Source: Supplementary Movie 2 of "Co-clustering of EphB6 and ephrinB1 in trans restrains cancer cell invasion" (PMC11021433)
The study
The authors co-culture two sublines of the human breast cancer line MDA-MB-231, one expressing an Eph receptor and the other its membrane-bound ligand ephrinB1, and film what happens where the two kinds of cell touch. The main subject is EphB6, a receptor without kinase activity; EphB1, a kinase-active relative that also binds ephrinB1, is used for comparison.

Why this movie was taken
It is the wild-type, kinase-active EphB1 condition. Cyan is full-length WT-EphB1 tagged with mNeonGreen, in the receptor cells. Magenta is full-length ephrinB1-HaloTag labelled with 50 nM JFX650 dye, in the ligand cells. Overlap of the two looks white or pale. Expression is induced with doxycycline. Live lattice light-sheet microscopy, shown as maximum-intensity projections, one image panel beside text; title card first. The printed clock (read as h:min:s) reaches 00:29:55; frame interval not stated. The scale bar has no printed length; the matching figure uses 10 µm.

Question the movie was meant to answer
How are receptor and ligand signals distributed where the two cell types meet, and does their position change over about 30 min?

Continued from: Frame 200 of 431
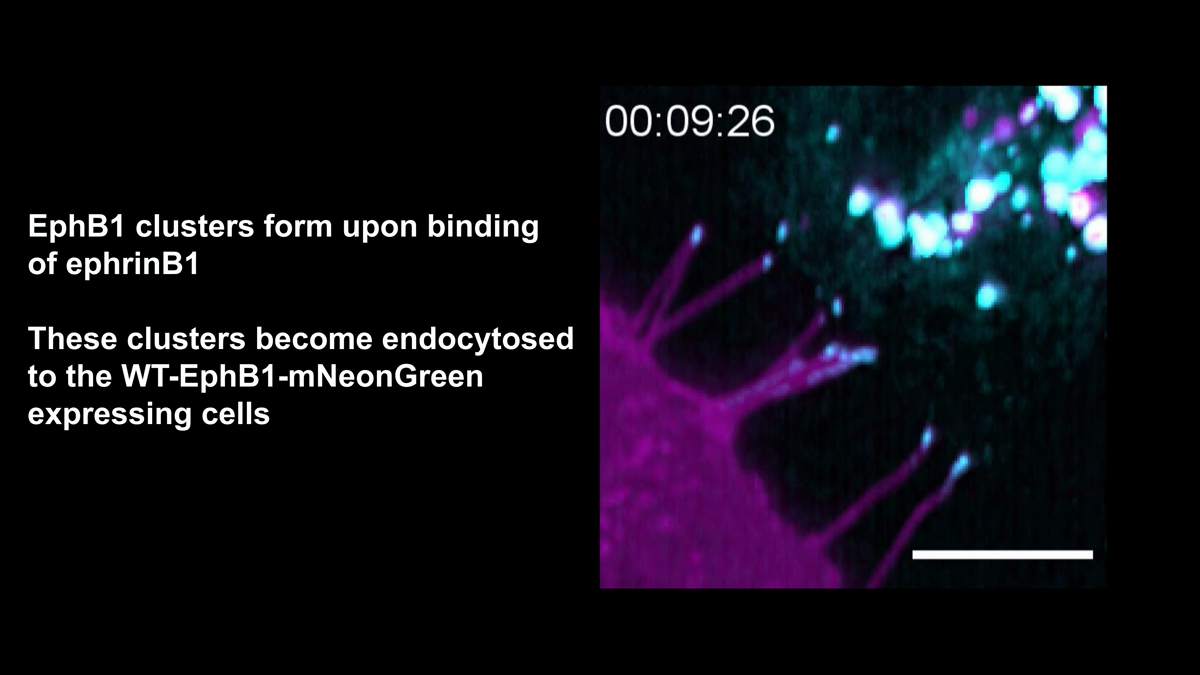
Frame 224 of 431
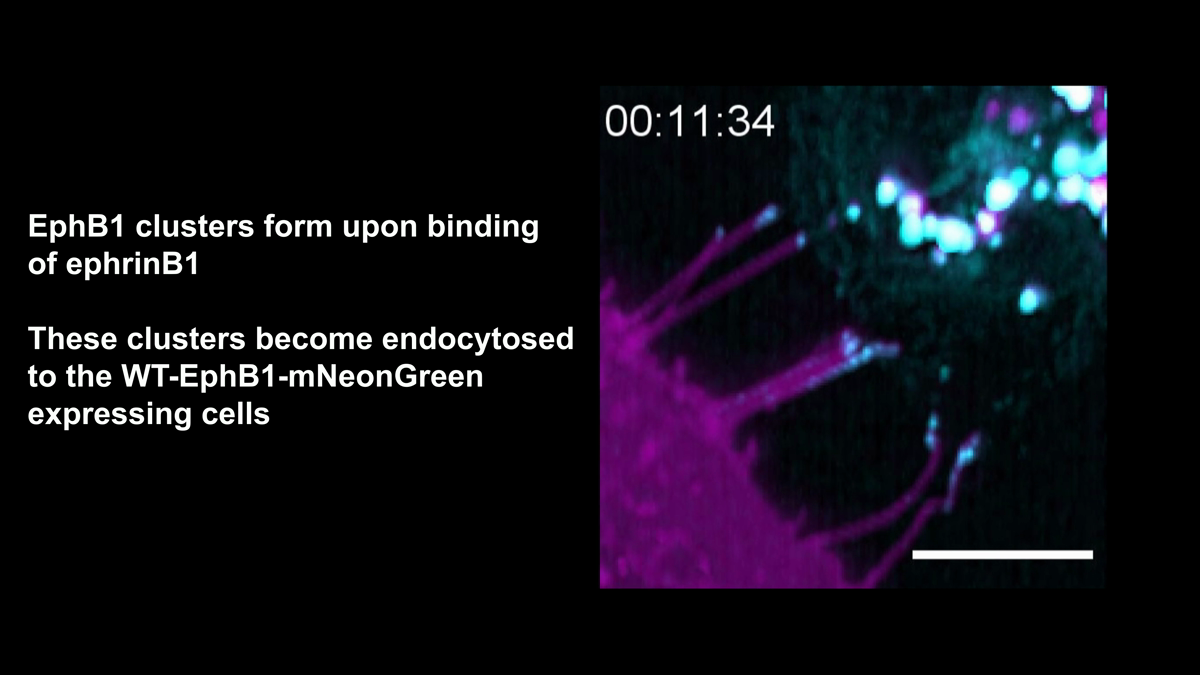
The receptor cell carries off pieces of two contacts as it backs away. The joint EphB1–ephrinB1 punctum freed earlier from the central cluster moves about 3 µm between 9:34 and 9:42, pauses just ahead of the remaining cluster, and is gone from there by 10:14. At that moment a small joint punctum appears against the underside of the middle clump, about 3 µm further in. If they are the same, this is delivery from contact to store, but the identity rests on one 8-s step. The fragment freed from the upper tip stays put until 9:42, moves nearly 3 µm to just inside the receptor cell's margin by 9:50, and is lost by 9:58. Waiting, then a sudden run, fits a cluster held at the surface and then passed to microtubule motors.

The clump and the solitary body below it shift roughly 2 µm away from the ligand cell, so part of their motion is whole-cell withdrawal. On the ligand cell, two upper protrusions that shared one tip cluster slide apart as one lengthens after the retreating cell, each keeping joint signal.

The lower shafts bow and kink while their tips hold, suggesting slack or side attachment; joint signal appears at one kink. By 11:34 a dim punctum lies nearly 3 µm ahead of the middle lower tip, possibly a new fragment.

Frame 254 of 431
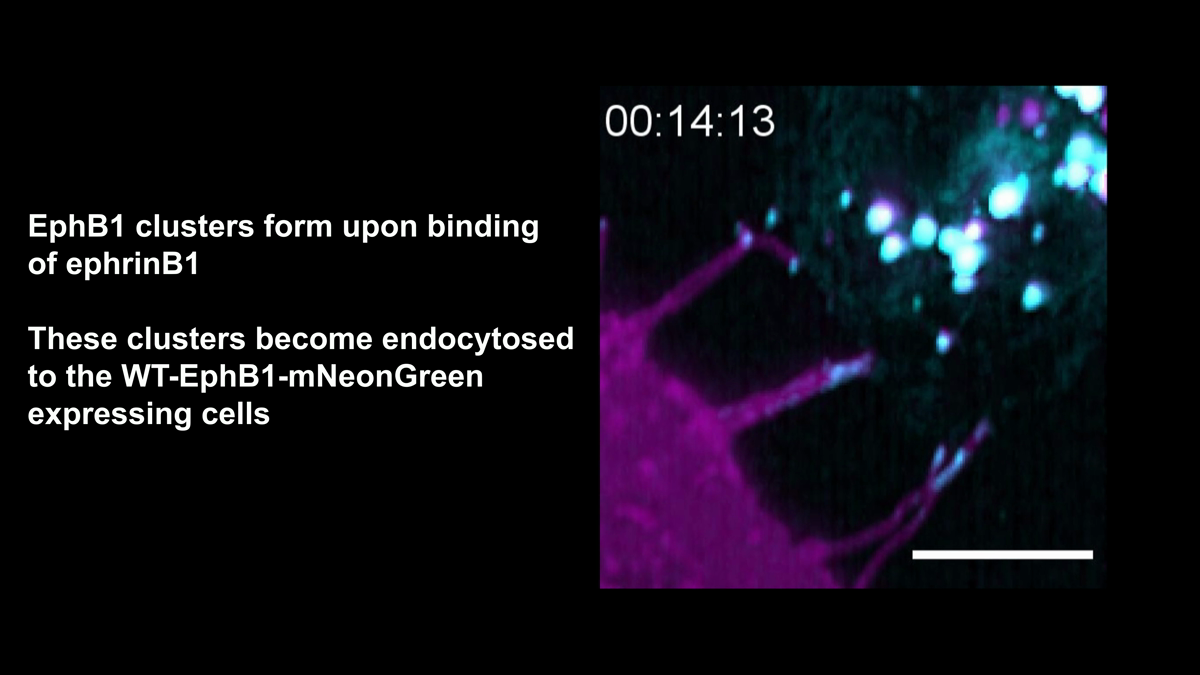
The receptor cell now takes a piece of the central contact in the clearest stepwise sequence so far. The thin end of the ephrinB1 protrusion, strung with small joint clusters, condenses into a few bright puncta by 12:54. The outermost rounds up and separates by 13:18, sits about 1 µm ahead of the tip at 13:49, then moves roughly 3 µm into receptor-cell territory by 14:13. The rest stays on the ligand cell. Slow gathering and release followed by faster travel fits clustering, scission and transport, though a projection can't show when it was internalised.

Elsewhere, the ligand cell's upper margin pulls back further and its upper protrusions converge into what looks like one shaft, with a bent branch still ending at the receptor cell. Lateral zippering under tension with anchored tips would explain this.

A joint streak below the middle clump at 13:18 could be a tubular carrier or motion blur. The dim punctum noted at 11:34 drifted back toward the ligand cell and was lost, so it is weak evidence for release.

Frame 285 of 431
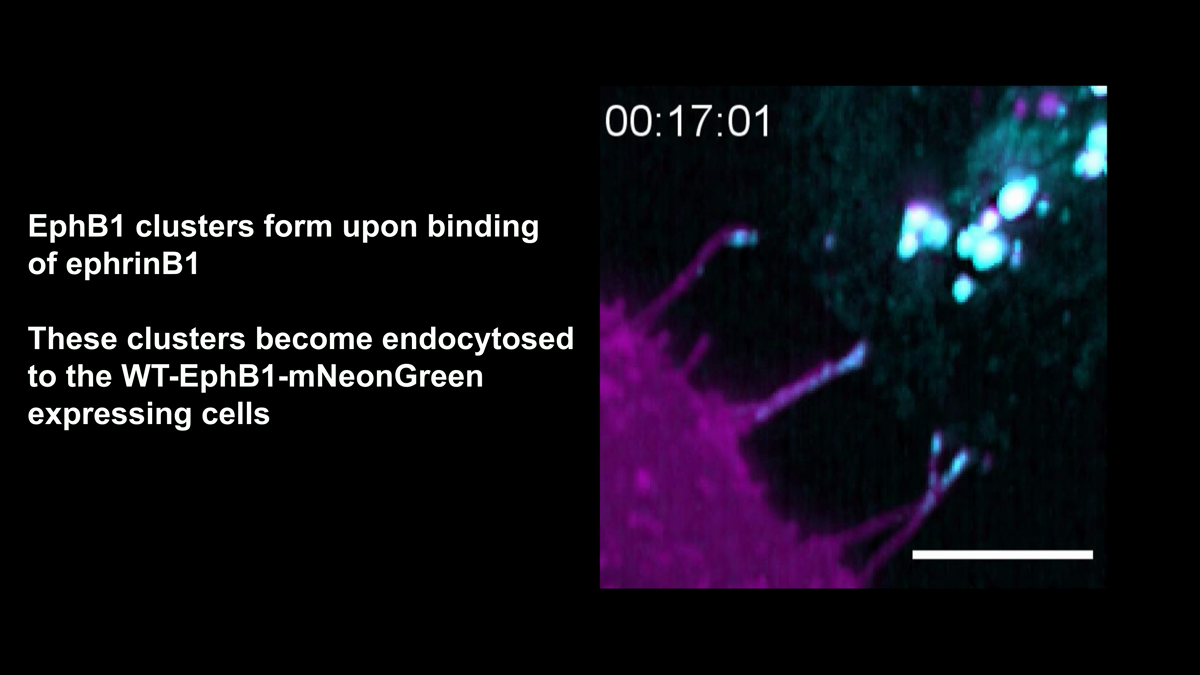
The receptor cell brings the piece freed from the central contact close to its store and takes another from the upper contact. The joint EphB1–ephrinB1 punctum lingers until 14:37. At 14:45 it is gone and a similar one lies about 2.4 µm further in; by 15:01, after a 2.2 µm step, that one lies against the middle clump and can't be told apart afterwards. This fits delivery to the store, though another small body from the clump could have been mistaken for it.

The body below the clump makes a fast reverse run, about 5 µm toward the contact between 15:57 and 16:05, or 0.6 µm/s, and then returns about 3 µm by 17:01. That speed fits microtubule motors. The bodies nearest the margin draw in and tighten into one clump. A small ephrinB1-rich punctum seems to move outward beneath the clump by 16:05, perhaps recycling.

At the upper contact, the ligand cell's shaft kinks, the bridge of joint signal beyond the kink thins at 16:29, and by 16:37 an EphB1-rich fragment with weak ephrinB1 stands apart from the tip. The tip recoils about 1.6 µm by 17:01, still carrying EphB1, as if a loaded tether had parted. The fragment has then left its place, and a spot at the receptor cell's margin briefly brightens in EphB1. Joint signal now extends further along the narrowed central shaft, so binding may be spreading there without uptake.

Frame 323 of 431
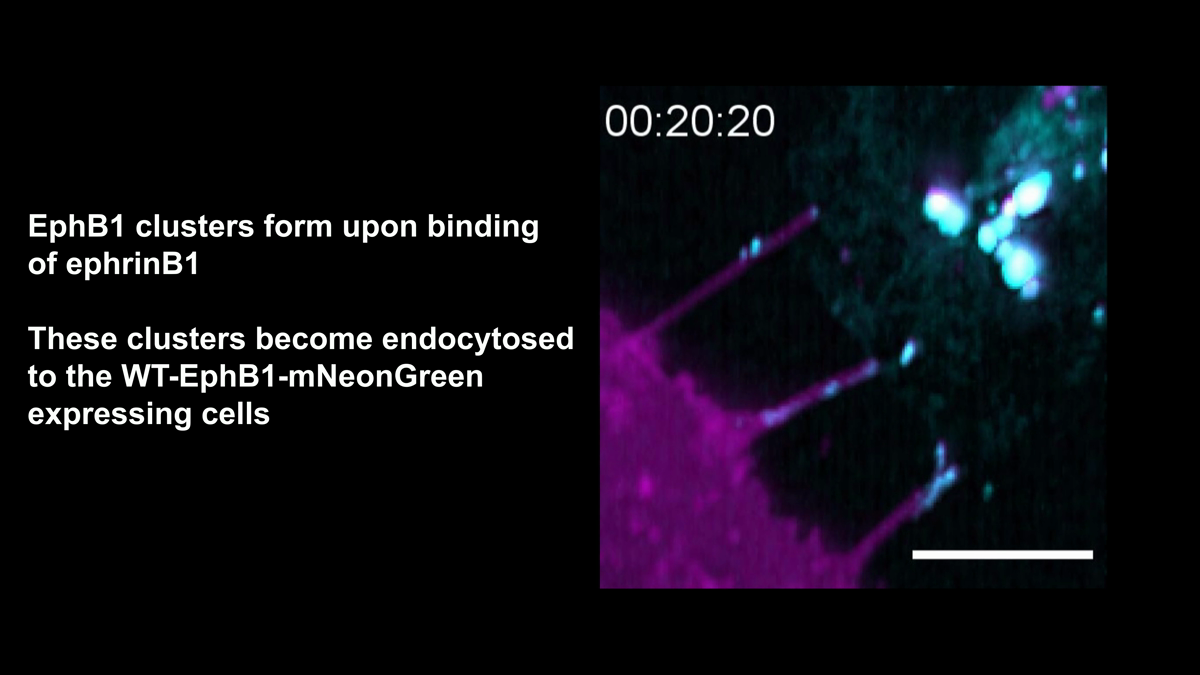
The receptor cell now claims the main tip cluster of the central contact and a smaller piece of the upper one, while the ligand cell reaches out again. At the central tether, the joint EphB1–ephrinB1 cluster rounds up against the receptor cell from about 19:09. By 20:20 it lies roughly 2 µm ahead of a tip with much less EphB1, while the clusters along the shaft stay behind. Clustering followed by detachment fits trans-endocytosis, though entry isn't resolved.

At the upper contact, the tip's EphB1 splits into a doublet. Its outer part, with only weak ephrinB1, stands clear by 18:21 and is gone at 19:01, when a similar punctum appears at the receptor cell's margin nearly 4 µm away. Piecemeal transfer is the simplest reading. The brighter inner cluster stays on the ligand cell. From about 18:37 an ephrinB1 tip emerges beside it and extends some 4 µm beyond. The shaft looks broad or doubled then, so a second protrusion may be sliding along the first. Steady growth of about 2 µm/min suggests actin-driven filopodial extension; pulling by the receptor cell remains possible. A trace of EphB1 at the new tip may mark re-engagement.

In the store, the body nearest the margin swings outward until 19:09, then probably rejoins its neighbours by 19:49, again showing reversible transport.

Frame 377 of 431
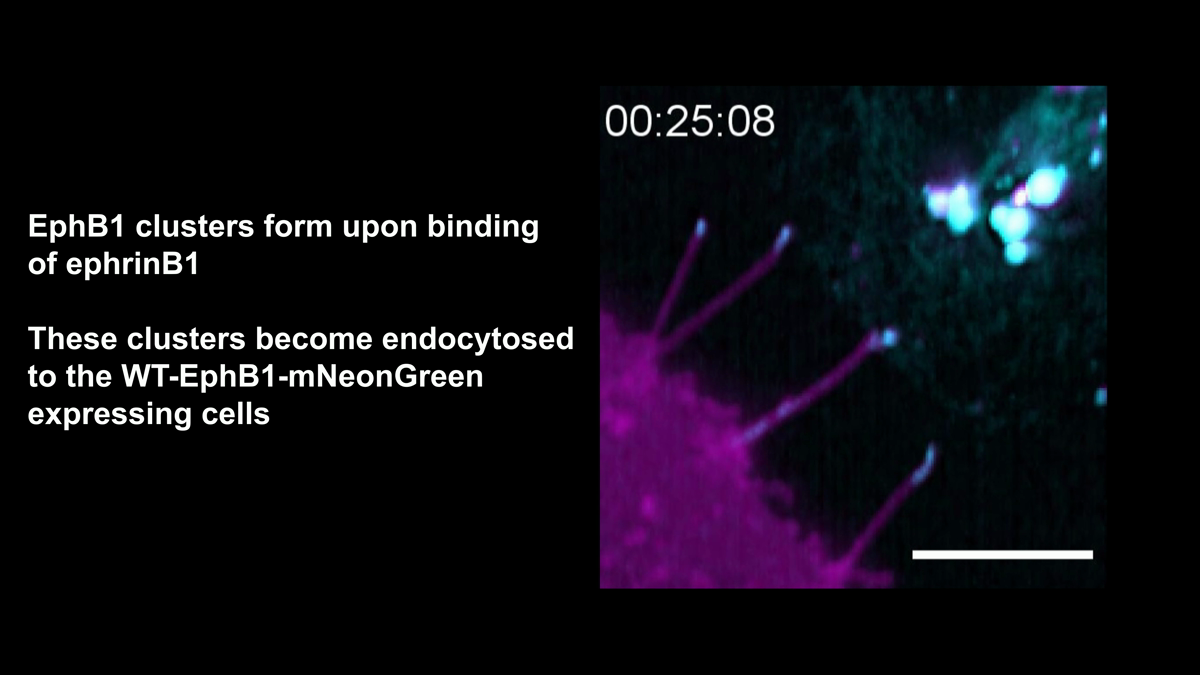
The receptor cell now carries cargo from the contacts all the way to its store, in the most complete uptake sequences so far. The joint EphB1–ephrinB1 cluster freed from the central tip moves about 3 µm inward by 21:08 and another 2 µm by 21:56, then is lost beside the store after 22:04.

The lower contact gives up two pieces. One branch detaches by 21:16 and travels about 4 µm across to the central tip, coming to rest against it by 22:04. From that doublet the outer punctum leaves by 22:52, creeps and then steps along the receptor cell's margin until 23:48, runs about 4.5 µm to the outer end of the store by 23:56 and is gone at 24:04. The other branch detaches as a streak, rounds up at 22:36 and moves about 8 µm inward by 23:24, with a last step to the clump's edge by 23:32. Slow drift along the margin fits a cluster still held at the surface by actin; later runs of up to 0.6 µm/s fit endosomes on microtubules. Fusion with the store isn't resolved.

Small joint clusters remain at both tips, perhaps reloading those sites.

At the upper contact, two protrusions unzip from one shaft. A bright EphB1 cluster riding the longer one vanishes between 21:16 and 21:24, untraced. Both tips keep EphB1 while swinging or retreating from the receptor cell, suggesting that some receptor stays with the ligand cell.

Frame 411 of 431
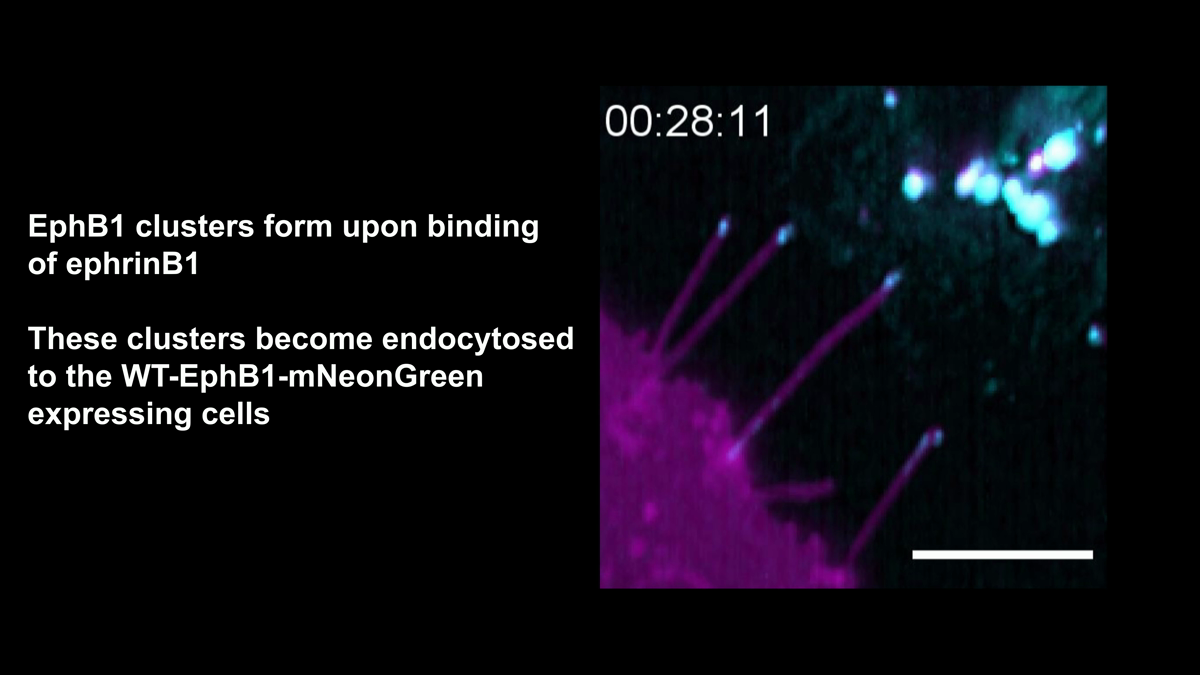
The receptor cell takes a further piece from both the lower and central contacts, and each contact leaves a smaller cluster on the ligand cell. At the lower one, the joint EphB1–ephrinB1 streak splits and its distal part lies about 2 µm ahead of the tip by 26:04. A punctum then appears beside the central tip at 26:12 and past it at 26:20, steps of about 4 µm each, before being lost. If it is the same piece, it crosses the receptor cell at 0.5 µm/s, which suggests transport by microtubule motors.

The central piece is clearer. It separates at 27:23, sits nearly 3 µm ahead of a dimmer tip at 27:39, then runs about 4 µm by 27:47 and 3.5 µm more by 27:55. It passes the outermost stored body without joining it and stops deep in the receptor cell, where it still lies at 28:11. Slow release followed by a fast directed run fits trans-endocytosis and endosomal transport.

The central protrusion lengthens by about 3 µm as its tip shifts along the receptor cell, so it stays engaged despite losing cargo. Joint signal persists at its base, suggesting that some receptor is held on, or drawn toward, the ligand cell. The nearby EphB1-free protrusion regrows to over 4 µm, probably exploring by actin polymerisation.

One stored body leaves the outer clump, stays out by the contact until about 26:59, then largely returns by 27:39 without visibly collecting a tip cluster.

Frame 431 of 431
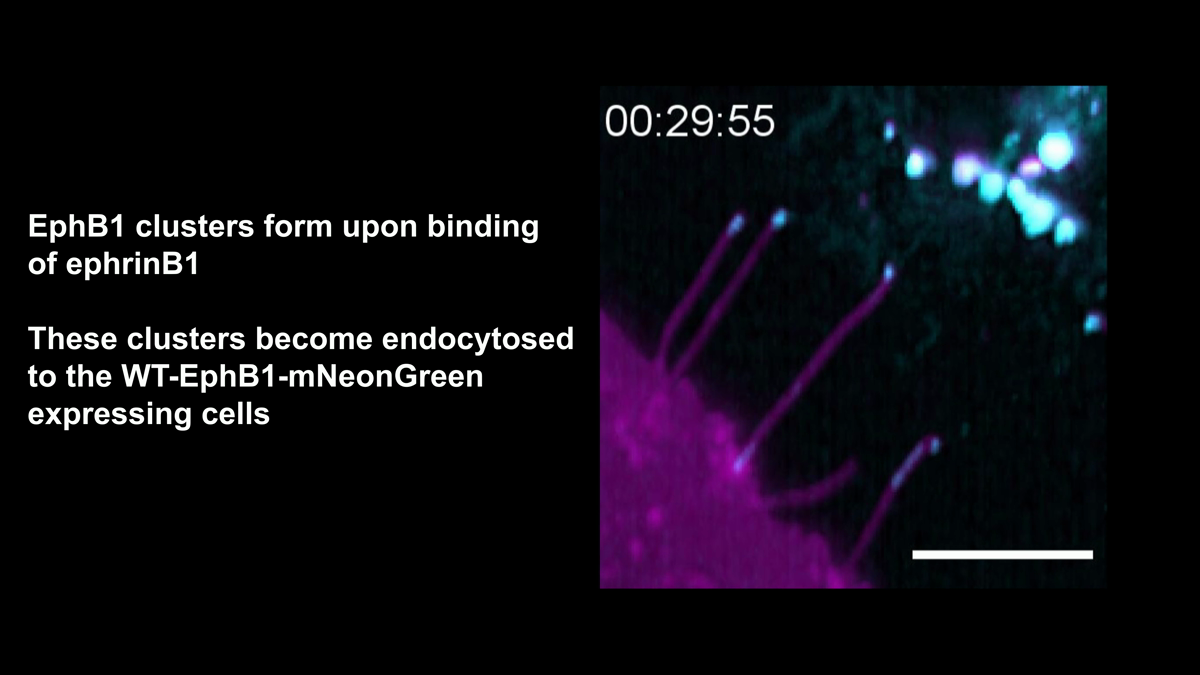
The receptor cell takes at most one small piece from the central contact before the recording ends. The tip cluster there stretches and resolves into two by 28:43, the outer part only about 0.6 µm ahead. By 29:15 one compact cluster remains, so the outer part was either taken up or merged back. The punctum that left this tip at 27:23 stays deep in the receptor cell, drifting back about 2 µm without joining the store, so newly taken cargo can remain a separate carrier for two minutes.

In the store, the body nearest the margin touches its neighbour at 28:27 and lies about 2 µm away by 28:43, another contact without lasting fusion.

On the ligand cell, the lower shaft bends while its tip holds, and joint EphB1–ephrinB1 signal lengthens behind the tip, suggesting slack and further binding along it. The two upper tips draw closer and keep EphB1. The EphB1-free protrusion sweeps and lengthens by about 1 µm, probably still exploring.

Over 30 minutes, joint signal repeatedly gathered at protrusion tips and left in pieces toward the receptor cell, supporting trans-endocytosis, though none was resolved crossing the membrane. The contacts persisted. This movie alone can't show that kinase activity drives uptake, and the study's companion D744N-EphB1 recording, a mutant that is probably kinase-dead, also shows joint bodies in the receptor cell.

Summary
EphB1 on the receptor cell binds ephrinB1 on the ligand cell. The joint complexes gather mainly on the ligand cell's thin protrusions, where they appear both to tether the cells and to supply cargo for uptake. The receptor cell already held many bodies rich in both proteins when recording began, probably from earlier trans-endocytosis.

It then took the contacts apart piecemeal, with roughly fifteen separations across all three contacts in 30 minutes. The usual pattern is that a tip cluster condenses, separates by 1–3 µm, waits, then runs inward in steps of 2–4.5 µm per 8 s (10 µm bar assumed). Several pieces could be followed to the edge of the store. A central piece freed at 13:10 probably arrived by 15:01, and one freed about 19:57 lay beside the store at 22:04. A lower streak that rounded up at 22:36 reached it by 23:32, and a punctum leaving the central tip at 22:52 reached it by 23:56. One freed at 27:23 ran about 10 µm inward and was still a separate carrier at 29:55.

Meanwhile the receptor cell backed away, its store shifting about 9 µm overall, so that much of the deep store left the field. Protrusions stretched, and stored bodies shuttled both ways, probably on microtubules. Joint-tipped protrusions remained at 29:55.

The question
Receptor and ligand overlap at protrusion tips, along some shafts and in large bodies within the receptor-cell area; ephrinB1 otherwise coats the ligand cell evenly. Their position does change: clusters repeatedly leave the contact toward the receptor cell, while no comparable joint bodies collect in the ligand cell. Ligand-cell ephrinB1 dimmed by only about a tenth, so bleaching doesn't explain the losses. The movie answers distribution and movement clearly, best in frames 318–363 and 402–411. It answers internalisation only partly, because projections can't place a punctum inside the membrane, several were lost and some merged back. Fast runs into the store make trans-endocytosis the best reading. Dependence on kinase activity is not tested here. The study's D744N-EphB1 recording, probably kinase-dead, also shows joint bodies in the receptor cell and a joint punctum separating from a protrusion tip, so kinase activity may not be essential for EphB1. In EphA3, by contrast, internalising ephrin-A5 needed an intact kinase (PMC2753297).

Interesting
1. EphB1 persists on ligand-cell tips that retreat (17:01) and near a protrusion base (29:55). The ligand cell may keep receptor, by reverse transfer or ripped-off membrane, or fine receptor-cell extensions may lie along the shafts. Uptake into both partners is known for EphB2 and ephrinB1 (PMC6781437). Retention is fairly sure, its cause unsure. A receptor-cell membrane marker, 3D views and surface-only labelling would distinguish these.

2. A protrusion without visible EphB1 shrinks and disappears by 9:26, and one nearby later regrows, while joint-tipped ones mostly persist. An upper tip recoiled as a fragment parted from it (16:37–17:01). Bound complexes may anchor protrusions against withdrawal. I am moderately sure, from few examples. Test with binding-deficient ephrinB1, an actin reporter and laser cutting to measure recoil.

3. Freed pieces wait or creep beside the contact for up to a minute or more, then jump inward. A lower piece even crossed to the central tip (21:16–22:04). This may mark two stages, a cluster held at the surface by actin, then an endosome on microtubules. The motion is fairly sure; the stages are a guess. Test with a pH-sensitive or surface-quenchable tag, dynamin inhibition, Rab5 and LAMP1 markers and nocodazole.

